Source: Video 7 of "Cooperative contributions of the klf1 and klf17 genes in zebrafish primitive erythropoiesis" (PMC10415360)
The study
The authors use CRISPR-Cas9 to make zebrafish lacking the transcription factor genes klf1, klf17 or both, and compare them with wild-type embryos to ask what these genes do in primitive erythropoiesis, the first wave of red blood cell production in the embryo.

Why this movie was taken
It is the wild-type reference for examining blood circulation on the yolk at 28 h postfertilization (hpf); a matching movie shows the klf1-klf17 double mutant. The live embryo carries the gata1:mRFP transgene, which labels erythroid cells red; the paper also reports labelled neurons in the neural tube. Embryos were anaesthetised, mounted in methylcellulose and imaged on a fluorescence stereomicroscope. Single panel, red on black. The related still images are ventral views with anterior at the top; the movie is probably oriented the same way, but this is not stated. Frame interval, total duration and scale are not given, and no clock or scale bar is visible in the frames supplied.

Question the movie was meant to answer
In a wild-type embryo at 28 hpf, how are the labelled cells on the yolk distributed, how abundant are they, and do they move, and if so how?

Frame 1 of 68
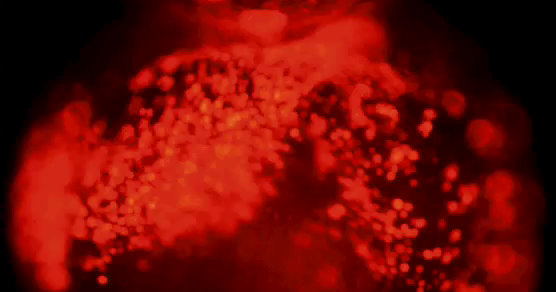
At 28 hpf the embryo's first red cells, the primitive erythrocytes, are crossing the yolk on their way back to the heart. In zebrafish these cells arise in the intermediate cell mass of the trunk, enter circulation at about 24 to 26 hpf while still round and nucleated, and mature as they circulate. Venous blood then spreads over the yolk through the common cardinal veins (ducts of Cuvier), which at this age are broad, shallow channels rather than narrow tubes, and converges on the heart's inflow. Klf1 and Klf17 are erythroid transcription factors, so this wild-type embryo sets the normal number, spread and movement of cells for comparison with the double mutant.

The gata1:mRFP erythroid cells are already abundant. They form a dense sheet on one side of the yolk, crowded enough that individual cells merge, and a looser stream on the other, where single round cells are resolved. Both lead toward a bright region at the presumed anterior end, probably near the cardiac inflow, leaving a cell-poor gap between them. The large, soft discs at the flank are probably cells out of focus on the curved yolk. Smeared cells along the inner edge of the sparser stream hint at flow, but one frame cannot establish movement; the following frames must.

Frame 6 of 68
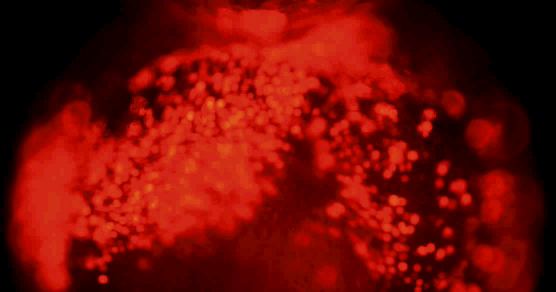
The primitive erythrocytes are being carried in the blood, but not all at one speed, and they advance in pulses. On the sparser side, a group of round cells near the flank shifts about one cell diameter toward the midline and the anterior end, moving at frames 1–2, nearly stopping at 2–4, then moving again at 4–6. A cluster there loosens into separate cells, while a pair farther anterior and the soft out-of-focus disc beside it barely move. Because these neighbours hold still, the shift is not whole-embryo drift. It fits venous return through a broad, shallow channel, where cells near the margins or touching the yolk surface probably lag.

Rearrangement is greater near the presumed inflow. A curved streak of cells there breaks up, and cells partly fill the dark pocket beside the dense stream, where round cells become easier to resolve. The dense stream advances and pauses at the same frames as the sparse one, from the opposite flank toward the same inflow, so one pump probably drives both, and the heartbeat is the obvious candidate. The dense sheet stays packed, so supply appears to keep pace with outflow.

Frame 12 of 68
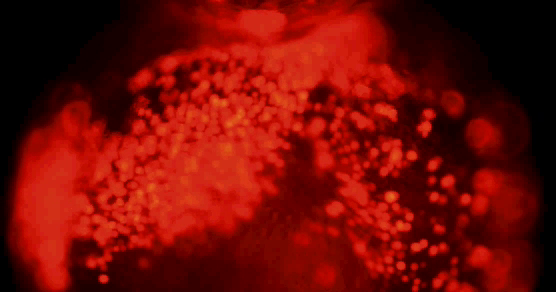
The return on the sparser side continues in beat-like surges, and individual erythrocytes move independently even within one small group. Near the flank, several round cells move a little under one cell diameter toward the midline and the presumed anterior end. They gain this in two advances, at frames 7–9 and 10–12, with stalls or a slight backward slip before each. A cell just lateral to them stays put, as does the pair farther anterior. So neighbours share a channel but not a speed. The stalled cells probably touch the yolk surface or the channel's lining, or sit in slack flow; these frames cannot separate those options. Along the inner stream, two adjacent cells come to overlap as one bright spot, suggesting that cells lie at slightly different depths.

Some of the soft flank discs also drift inward, supporting their reading as out-of-focus blood cells entering from the side.

The dense stream surges and stalls in the same frames, and its cells near the inflow slip back visibly between advances. This is the timing expected of blood drawn in and checked by each heartbeat. The sheet remains packed, with no visible depletion.

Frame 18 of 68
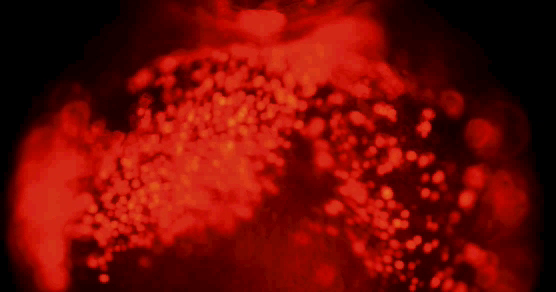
The returning erythrocytes are moving past and over stalled ones, so the sparse side carries cells at several speeds and probably several depths. Near the flank, a small group again moves almost one cell diameter toward the midline and the presumed anterior end, in surges broken by brief backward slips at about frames 13–14 and 16–17. Its leading cells close on a stationary cell, while the crowd in the inner stream advances only about half as far. A soft disc drifts inward until it overlaps the stalled flank cell, which stays in place; they now look like one larger spot. This is superposition rather than fusion or growth, and it shows that the stalled cell does not block the route. Adhesion to the channel lining or yolk surface could hold such cells, as could slack flow.

The dense stream stays crowded, but it moves too: its anterior cells advance about a third to half of a cell diameter toward the inflow, while its crowded core barely shifts. Both streams have now surged together every three to four frames since the start, which makes a heartbeat the likely driver.

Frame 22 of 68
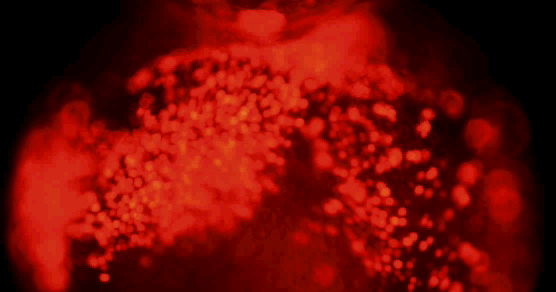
The return on the sparser side continues, and the erythrocytes are sliding past stalled ones at separate depths. Near the flank, small round cells again move roughly half to one cell diameter toward the midline and the presumed anterior end, with a near stop at about frames 19–20 between two advances. Two of them catch up with a cell that has not moved and now partly overlap it, while the static pair farther anterior holds still. The merged flank spot lengthens along the flow, probably because the passing cell is emerging ahead of the stalled one. In the inner stream, a bright spot resolves into two cells, as expected if it was superposition rather than a single large cell. The stalled cells thus slow nothing visibly around them; adhesion and slack flow both remain possible.

Beside the inflow, cells smear into a streak as the flow speeds up and become distinct again when it checks. This follows the same advance-and-stop cycle as the yolk cells, as expected if heartbeats pace both. The dense stream remains packed.

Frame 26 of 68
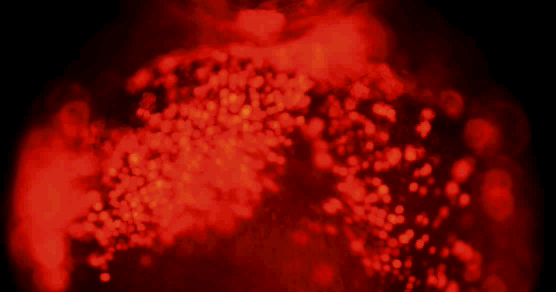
The spot at the flank has come apart into two erythrocytes, which confirms that one cell was passing over another rather than fusing with it. The larger, more blurred cell moves inward and toward the presumed anterior end until a gap opens behind it, while the smaller, sharper cell stays where it was. Their difference in focus supports different depths: the passing cell is carried by the blood, and the other probably rests on the yolk or channel lining. Its long hold favours contact over free suspension, but does not distinguish adhesion from slack flow.

Small cells closer to the midline move about half a cell diameter the same way. They slip back slightly at frames 23–24 and surge ahead at 24–26, while the static pair farther anterior still does not move. Near the inflow, the bright region changes outline and adjacent cells make the same reversal and surge, only larger. Shared timing fits one cardiac pulse reaching the whole yolk, weaker with distance from the inflow. The dense stream remains full and pulses with it.

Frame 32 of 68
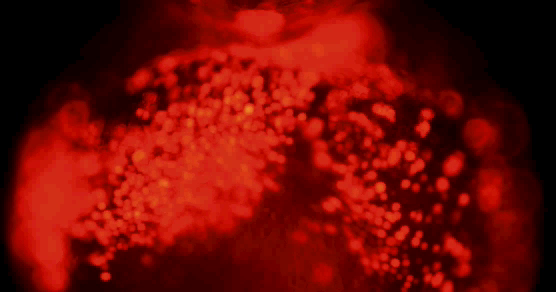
The flow carries erythrocytes past a second stalled cell, so overtaking at different depths recurs on the sparser side. A compact spot nearer the midline comes apart: one cell stays put while its partner slips ahead toward the presumed anterior end, and two more cells close in from behind. The large blurred cell that passed the flank cell keeps drifting inward by about half a cell diameter, with its neighbours and the soft flank disc. The stalled cell behind it and the more anterior pair still hold position. These holds outlast several passing cells, so contact with the yolk or channel lining remains likelier than slack flow alone.

The dense stream offers landmarks: its brightest spots toward the flank shift slightly toward the midline and anterior, so that sheet is still creeping, fastest along its anterior side and slowest in its packed core. Near the inflow, cells smear and resolve again as the bright region changes outline. Cells in both streams advance at frames 27–29, pause at 29–31 and start forward again at 31–32, so the recurring pulse has a period of between three and four frames.

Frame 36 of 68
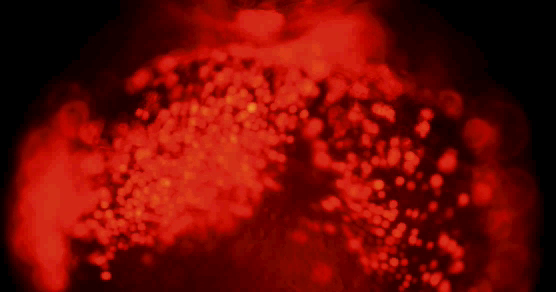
The returning erythrocytes now catch up with a stalled cell nearer the midline, and the dense stream gives firmer evidence of its own slow flow. On the sparser side, a moving cell closes on that stationary cell until the two overlap in one compact cluster, another partial overlap in projection. Two larger, blurred cells advance together by about half a cell diameter inward and toward the presumed anterior end, while the sharper flank cell behind them and the more anterior pair still hold position. Continued passage past these fixed cells keeps contact with the yolk or channel lining the likelier explanation, though binding itself is not shown. A soft flank disc also drifts inward.

In the dense stream, the brightest cell shifts slightly toward the midline and anterior. The two sides thus converge in opposite lateral directions, which whole-embryo drift could not produce. Near the inflow, cells slip back at frames 33–34 and rush forward at 34–36, and the yolk cells on both sides show the same reversal and surge on a smaller scale, consistent with cardiac pulsing of the whole return.

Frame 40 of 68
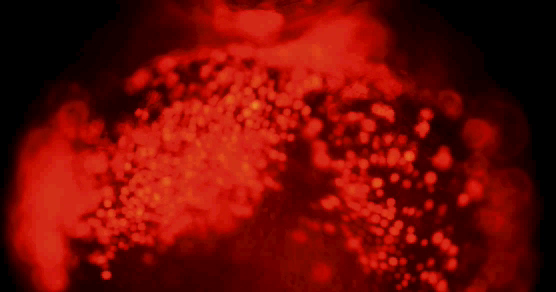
The pulsed return continues, and the stalled flank erythrocyte is now meeting another cell from behind: a soft flank disc drifts inward until its edge reaches it, while the stalled cell and the more anterior pair hold position. One cell thus stays put as successive neighbours arrive, which again favours contact with the yolk or channel lining. Ahead of it, the two larger, blurred cells and several small round ones move up to about half a cell diameter inward and toward the presumed anterior end, most of it in a single surge at frames 38–40 after a near stop.

Nearer the midline, the compact cluster gains a brighter spot as cells overlap more closely. The brightness probably comes from two mRFP-filled cells stacked in depth, not from a rise in expression, which would be too quick and local.

In the dense stream, the brightest cell again shifts slightly toward the midline and anterior. Cells near the inflow stall and then advance in the same frames as the yolk cells, while the bright region changes outline, as expected of one shared heartbeat.

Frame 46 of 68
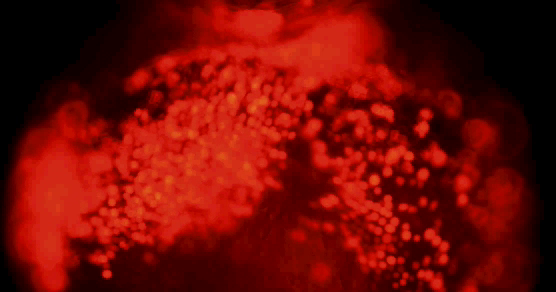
The bright spot nearer the midline now resolves as its overlapping erythrocytes separate. One cell stays in place and dims to the level of its neighbours, while its partner slips toward the midline into the cluster ahead. This supports stacking in depth, rather than rising mRFP expression, as the source of the extra brightness.

At the flank, the soft cell slides inward until it lies just anterior to the stalled erythrocyte, which again holds position, as does the more anterior pair. Contact with the lining or yolk remains the likelier reason for these holds. Farther back, a file of cells moves almost one cell diameter inward and anteriorly, so fresh cells keep arriving. These moving cells gain their distance in two surges, with a brief stall or slip back before each.

In the dense stream, the brightest cell and several cells at its flank edge creep toward the midline and anterior, while one at its posterior margin barely moves. Slow flow with lagging marginal cells thus probably occurs on both sides. Cells at the inflow reverse and surge in the same frames, keeping the three-to-four-frame beat.

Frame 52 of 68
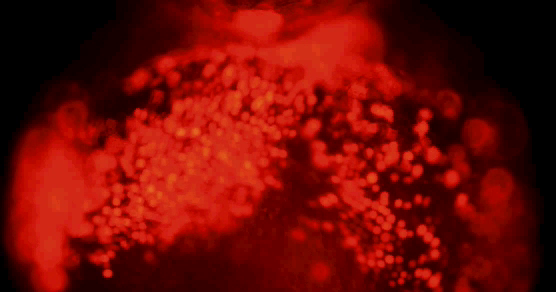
The flow carries a second erythrocyte past the stalled flank cell. The larger, soft cell that lay just anterior to it slides inward, opening a clear gap, while the stalled cell barely shifts. Since it has now outlasted two passing neighbours at the same spot, contact with the yolk or channel lining looks likelier than slack flow alone, though the nature of that contact remains unknown. Ahead, a faint cell emerges from beside a larger, blurred one and reaches the static pair, which does not move. The file of cells farther back advances by roughly one cell diameter toward the midline, and a soft flank disc drifts in behind, so supply continues.

In the dense stream, cells at the flank side edge inward while the one at the posterior margin lags, creeping much more slowly. Two bright spots appear side by side within the sheet, probably from cells stacking in depth. Near the inflow, cells reverse at frames 50–51 between forward rushes, and the moving cells on the yolk stall or slip back in the same step, so the cardiac pulse reaches them too.

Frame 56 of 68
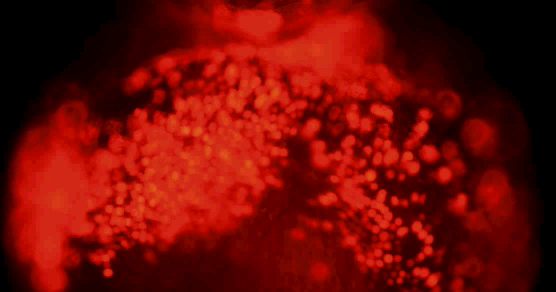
The pulsed return continues, and erythrocytes keep catching up with stalled ones, closing gaps in one place while clusters loosen in another. On the sparser side, a larger, soft cell moves inward and toward the presumed anterior end until it touches a smaller cell that barely moves. Farther back, a small cell closes on the one ahead until the two merge into one spot, probably another overlap in depth. Small cells in between advance by about half a cell diameter, checked by a stall or slight backward slip at frames 53–54 before the next surge. Closer to the inflow, a compact cluster opens into separate cells, so local crowding looks transient, as expected if neighbouring cells travel at different speeds.

The soft cell that passed the stalled flank cell keeps moving away, while the stalled cell shifts only slightly. Faint cells trailing from the static pair rearrange toward the midline, yet the pair holds position, again favouring contact.

The dense sheet stays full, its paired bright spots edging toward the midline while the posterior marginal cell lags. Cells beside the inflow reverse and rush forward more abruptly, at the same beat.

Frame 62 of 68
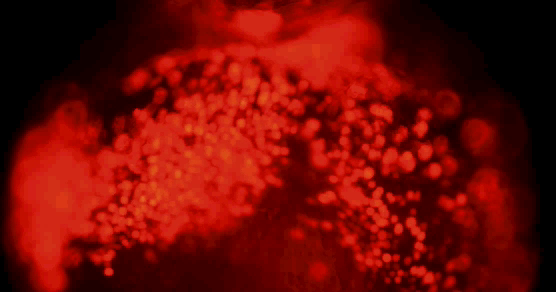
The flow carries a third erythrocyte past the stalled flank cell. A softer cell overlapping it slides inward until the two separate, while the stalled cell keeps its place. Repeated passage at one spot again favours contact with the yolk or channel lining. Beside the static pair farther anterior, the faint trailing material resolves into a separate round cell that moves off toward the midline while the pair holds.

Farther back, an arc of small cells advances nearly one cell diameter inward and anteriorly with its shape largely intact. Neighbours can therefore share a speed locally, so the uneven speeds probably reflect position and contact rather than independent migration. The arc pauses at frames 56–58, surges, checks at 60–61 and surges again, as the inflow does. A soft flank disc drifts in behind it, while a more anterior disc holds.

In the dense stream, a small cell-poor hollow persists and the paired bright spots edge toward the midline, while the posterior marginal cell creeps far more slowly. Cells near the inflow resolve more clearly as dark gaps open between them, and their reversals keep time with the yolk cells.

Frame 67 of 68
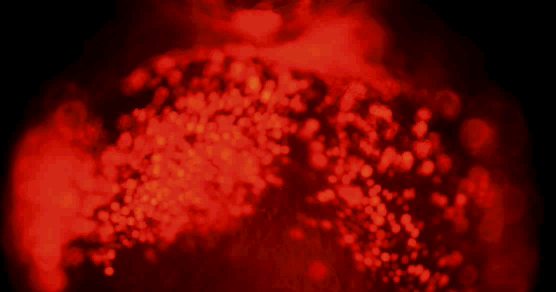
The wild-type yolk circulation remains full of erythrocytes and moves in small, pulsed advances. The softer cell that had just cleared the stalled flank cell slides farther inward, widening the gap, and another soft cell comes up behind, while the stalled cell holds, as does the more anterior pair. Anterior to them, larger cells advance by about half a cell diameter. The arc of small cells nearer the midline moves farther, most of a cell diameter, and stays largely intact, which again fits carriage by shared flow. It advances in two surges separated by a check at frames 63–64. A soft flank patch drifts inward and begins to resolve into separate lobes, probably overlapping cells, while the disc anterior to it stays put.

In the dense stream, two bright spots stand out near the inflow, probably from cells stacking in depth, and a dark gap opens beside them. The sheet stays packed and its posterior marginal cell creeps. Cells are thus abundant on both sides, though unevenly distributed; most tracked cells advance with each beat while a few hold fast. The beat recurs about every 3.4 frames, but without a clock neither absolute speed nor heart rate follows, and the frames do not show what holds the stalled cells.

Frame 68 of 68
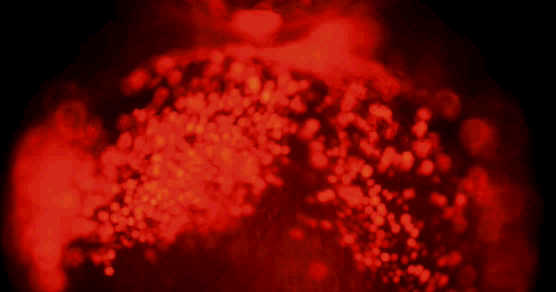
The blood-filled region near the presumed inflow changes shape in a single frame step, while the erythrocytes on the yolk barely move. Its lateral border draws inward and dims, and its posterior-lateral corner becomes a more distinct lobe beside the sparse stream. The round cells and short chains just posterior to it keep their arrangement, as do the static pair and the cells in the dense stream, so whole-embryo movement cannot explain the change. The step falls in the pause between two surges. Throughout the movie the lateral part of this region brightens when yolk cells advance and dims when they stop or slip back. It therefore behaves like a heart chamber that fills as blood enters and empties as inflow halts, probably at the venous end of the heart, though the heart itself is not labelled.

The lobes in the soft flank patch remain visible, which keeps overlapping cells the likely reading. The holding of all cells over one step adds nothing about adhesion, because even freely carried cells stop in this phase of the beat.

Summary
In this wild-type embryo at 28 hpf, the blood returns nucleated primitive erythrocytes across the yolk toward the presumed anterior end, probably through the broad, shallow common cardinal veins to the cardiac inflow. No clock is shown, so times are frame numbers. At frame 1 a packed sheet covers one side and a looser stream the other, with a cell-poor gap between. From frames 1 to 68 cells on both sides converge on the inflow from opposite flanks. They move in pulses: both streams advance, then stall or slip back, about every 3.4 frames, or some 20 times in the movie. Reversal is strongest near the inflow and slight at the flanks. The lateral part of the bright inflow region fills as cells advance and empties as they stop, as a beating heart chamber would. Some cells hold, including an anterior pair throughout and a flank cell that three neighbours pass (around frames 22–26, 46–52 and 56–62). The dense sheet moves fastest along its anterior side and barely in its core. Its posterior marginal cell advances a little over one cell diameter overall, against a slight opposite drift of fixed features, so it is slow rather than stuck. Both sides remain populated to frame 68, so supply roughly matches outflow.

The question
Labelled erythroid cells are abundant on both sides of the yolk but uneven: crowded on one side, sparser on the other, few in the midline gap (frames 1, 22, 36, 56, 68). They do move, carried passively toward the presumed inflow in heartbeat-like surges, at unequal speeds, with a few held in place. Freely moving sparse-side cells commonly gain half to one cell diameter in six frames. The movie answers distribution, relative abundance and the manner of movement clearly. Crowding prevents counting in the dense sheet, and without frame interval or scale neither speed nor heart rate can be given in absolute units. It cannot by itself show how the double mutant differs.

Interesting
1. Held erythrocytes persist while others pass them. They may touch the lining or yolk, or sit in slack flow. The holding is well supported, but the cause is uncertain. Fast confocal imaging with a labelled endothelium, plus stopping and restarting the heartbeat, would separate contact from slack flow.

2. The two sides carry very different cell densities. This could mean unequal venous channels or unequal supply, but tilt or focus might contribute. The matching double-mutant movie has far fewer cells yet is lopsided toward the same side of the image, so anatomy or a shared mounting angle is plausible. Two embryos cannot show it is typical. Imaging many embryos in fixed orientation, with light-sheet counts and vessel labelling, would test it.

3. Yolk cells surge together with the inflow, and briefly run backward near it. The synchrony is well supported. The backflow might arise because the inflow of so young a heart does not yet close fully as the chamber contracts; that cause is a guess, because the heart is not separately labelled. With only three to four frames per beat, any travel delay of the pulse is hidden. High-speed imaging of heart and yolk together, at several anaesthetic doses, would resolve the delay, the backflow and anaesthetic slowing.

